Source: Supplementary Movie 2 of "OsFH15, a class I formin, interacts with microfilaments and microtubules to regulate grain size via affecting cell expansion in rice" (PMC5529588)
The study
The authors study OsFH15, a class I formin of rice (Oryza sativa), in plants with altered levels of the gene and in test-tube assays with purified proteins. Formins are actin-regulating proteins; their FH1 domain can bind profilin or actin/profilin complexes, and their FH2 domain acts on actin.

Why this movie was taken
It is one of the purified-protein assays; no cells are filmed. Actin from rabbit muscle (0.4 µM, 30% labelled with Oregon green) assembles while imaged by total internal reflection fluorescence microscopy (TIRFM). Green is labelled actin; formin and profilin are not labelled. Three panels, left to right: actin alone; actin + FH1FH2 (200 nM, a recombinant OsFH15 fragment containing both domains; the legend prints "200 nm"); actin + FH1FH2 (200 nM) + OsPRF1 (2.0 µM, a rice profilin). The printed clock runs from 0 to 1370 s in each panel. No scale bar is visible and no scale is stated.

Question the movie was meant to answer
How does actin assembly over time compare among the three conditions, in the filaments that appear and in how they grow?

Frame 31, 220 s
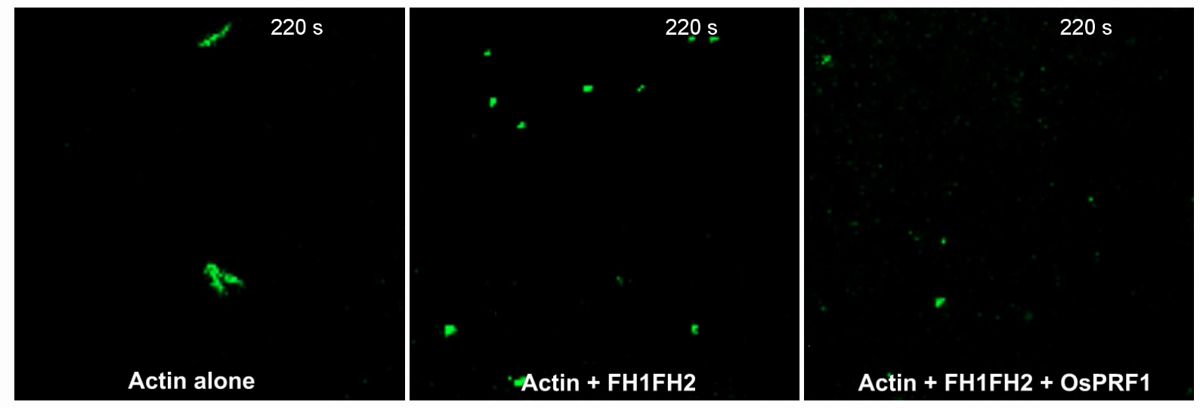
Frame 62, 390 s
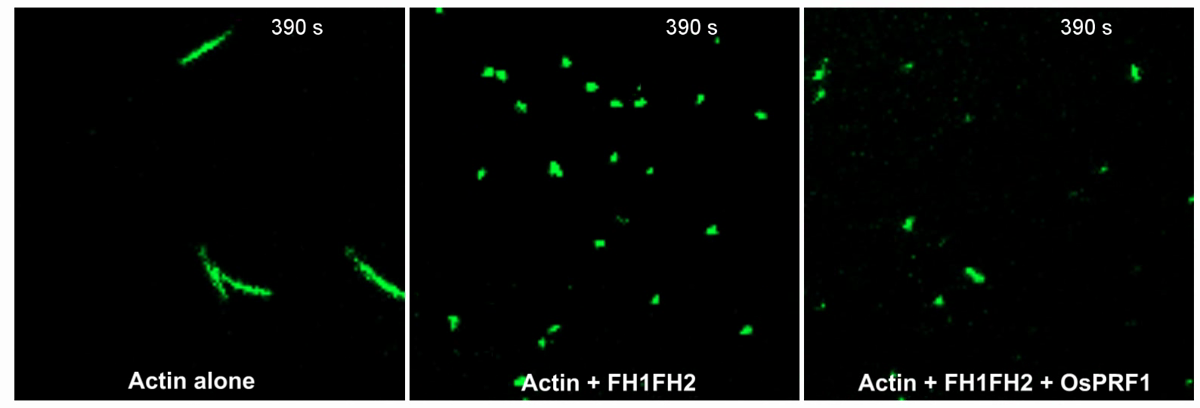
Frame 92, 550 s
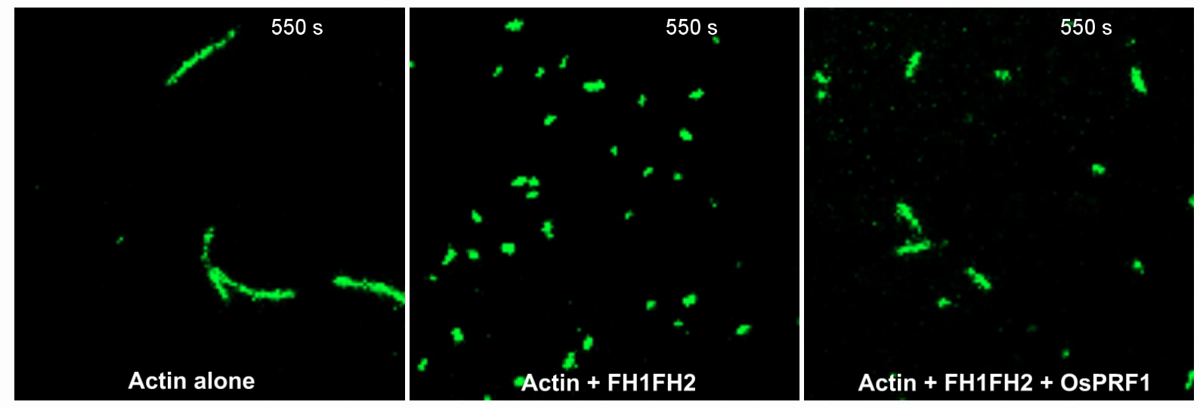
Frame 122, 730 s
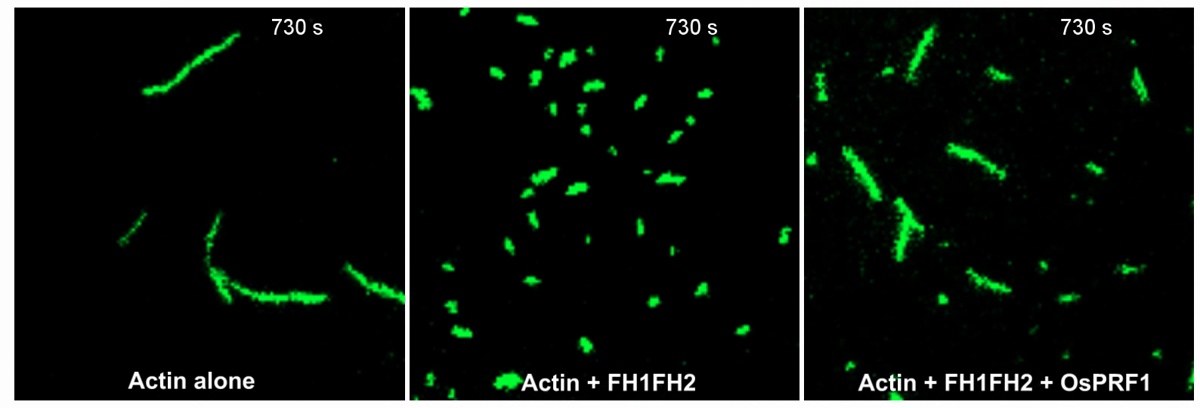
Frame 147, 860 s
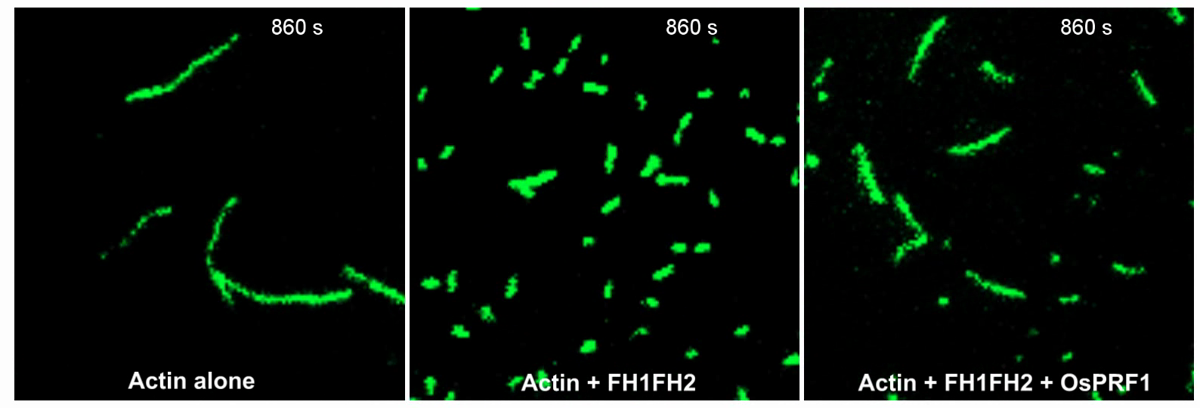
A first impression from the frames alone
The oldest held FH1FH2 filament grows early and then nearly stops, so its slow growth is not one constant rate. Seen: this object keeps its site from about 130 s. It is a compact spot at 270 s and nearly doubles its long dimension by 550 s. It then gains only about a tenth more by 860 s, after which neighbours overlap it. Actin-alone ends keep an almost constant pace over the same period. Established: an FH2-occupied barbed end at constant monomer should elongate slowly but steadily. Inference: the deceleration, while the object count climbs, suggests falling free monomer, late capping, or arrest by the glass, on top of any constant FH2 slowing. The notes leave 'slow ends or shared monomer' open and average the rate over the run, which would hide this. A counterpoint is that another held speck lower in the field still lengthens slowly after about 700 s. Spots this small in a saturated display are poorly resolved.

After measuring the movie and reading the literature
One slow formin filament stalls; the field doesn't
The oldest fixed actin filament in the rice-formin panel lengthens in a spurt and then nearly stalls, but of 34 fixed filaments tested there only 4 slow down overall while 10 speed up, so this is filament-by-filament variation (cause untested) and not a slowdown of the whole sample.

What could not be tested comes first: the raw stack, filament polarity, formin position and free monomer are unavailable, so the cause of any stall stays open.

The first reader picked one actin object in the formin panel and said it grows early and then nearly stops. The pixels agree. It is a compact spot of about 10 pixels until roughly 320 s, extends at one edge to 22 pixels by 560 s, then gains two or three pixels up to 868 s. The rate falls about fourfold, from 0.046 to 0.012 px/s. The drop survives four thresholds and width subtraction, and a single line is rejected against two breaks with correlated noise (p=0.0045; p=0.002), though not against one break (p=0.062). Growth is not fastest at the start: the first 200 s are flat and limited by blur in a saturated display.

The wider message, that something slows formin-bound ends as the run proceeds, fails. Among 35 held objects early and late halves have the same median rate (p=0.33). In a break test on 34, 4 slow, 10 speed up and 20 show no significant change. Thirteen of 34 reject a constant rate with two breaks, and 7 of these, including the oldest, show a spurt followed by slowing, but its onset is scattered from 579 to 1209 s. At least two of the seven have negative phases that suggest site replacement or tilting. Rates do not fall with clock or age, despite a dip to zero median around 850-1000 s, and 10 of 23 held objects grow significantly at 1120-1370 s. No common slowdown appears at 40 nM (n=6), 100 nM (n=22) or in Movie 3 (n=19); Movie 1's 200 nM panel is this same recording. The actin-alone filament varies only between 0.12 and 0.16 px/s, which is detectable but small.

Best reading: unsynchronised filament-by-filament variation in this one recording. The oldest filament was unusually fast at 320-570 s and ordinary afterwards. Tighter capping, surface hold, replacement or joining cannot be separated; Methods S5 names no tether.

The paper gives only mean rates, about 0.4 subunits/s here, in bar charts. By the Fig. 4 bar this filament averages about 0.5 by my estimate. Single-filament pauses in TIRF (PMC4375888) and wide rate differences among formin-held filaments (PMC5698482) are already in print. What remains is a modest point: the mean may hide static and growing filaments side by side.

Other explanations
1. Falling free monomer as main cause (about 8%). For: paper Fig. 4A,F pyrene curves with 200 nM FH1FH2 level at about 600 s, but at 2 µM actin in bulk; median held slope is 0.000 in the 850-1000 s window and 0.000 at 870-1120 s. Against: it recovers to 0.013 and 0.019 px/s in the next two windows; slope against clock rho +0.17, p=0.09; area per frame rises 3906 to 10375 px; passing objects lengthen, median 14 to 18 px; 10 of 23 held objects grow significantly at 1120-1370 s.

2. Age-dependent capping of all ends (about 10%). For: the paper's capping assays. Against: slope against age rho -0.09, p=0.35; 10 speed up, 4 slow. Capping of this single end is not excluded.

3. Arrest by the glass as the cause of this stall (about 25%, nested in the best explanation). For: Methods S5 names no tether, only 1% methylcellulose in the 2x buffer, so how objects are held is unknown. Against: the rod swings; held and passing lengths are similar, but passing objects are different filaments each time, so this is indirect.

4. Brightening or replacement making the whole pattern (about 15%). For: saturation; width growth before 390 s; negative phases in other tracks. Against: the post-550 s slowing survives four thresholds and width subtraction, and occupancy is continuous.

5. Joining of a neighbour making the spurt (about 15%). For: FH1FH2 bundles filaments. Against: the edge advances gradually.

6. Constant rate plus noise for this object (under 5%): p=0.0045 and 0.002; one-break p=0.062 counts the other way.

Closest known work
Nearest: PMC4375888 (opened), eLife 2015: single-filament TIRF traces at constant rate with occasional barbed-end pauses and a dominant non-elongating pointed-end state; cites Kuhn & Pollard 2005 and Fujiwara 2007 for pauses attributed to artefacts. Same: single-filament pauses in TIRF. Different: no formin, known tethers.
PMC5698482 (opened), Nat Commun 2017: mDia1-driven elongation varies widely among 17 tethers and is lower when formin rotation is restricted. Same: rates at formin ends differ between filaments. Different: magnetic tweezers; the passages read show no spurt-then-stall.
PMC6056239 (abstract only): FH2 slows elongation by 5-95%; simulation.
PMC5529588 (source, opened): mean slowing only.
Left as new: the same kind of variation in a movie of a plant formin fragment, unproven in mechanism. No plant-formin paper on it was found in checks (open-access coverage only).

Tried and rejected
Duplicate frames: about 111 of 240 transitions are near-duplicates; 130 distinct frames used, clock interpolated between printed anchors. Threshold and width artefact tested. Correlated noise tested. Monomer depletion tested by clock, age, length and passing objects. Movie 1's 200 nM panel rejected as a repeat. Half-split test alone rejected as the deciding test because it misses the oldest object; replaced by break tests on 34 of 35 objects (one had no length variation). The last count in a check crashed and was rerun in a check. Data after about 870 s not used for the oldest object: neighbours overlap. Tracks are selected for isolation, so fast growers and merged sites are underrepresented.

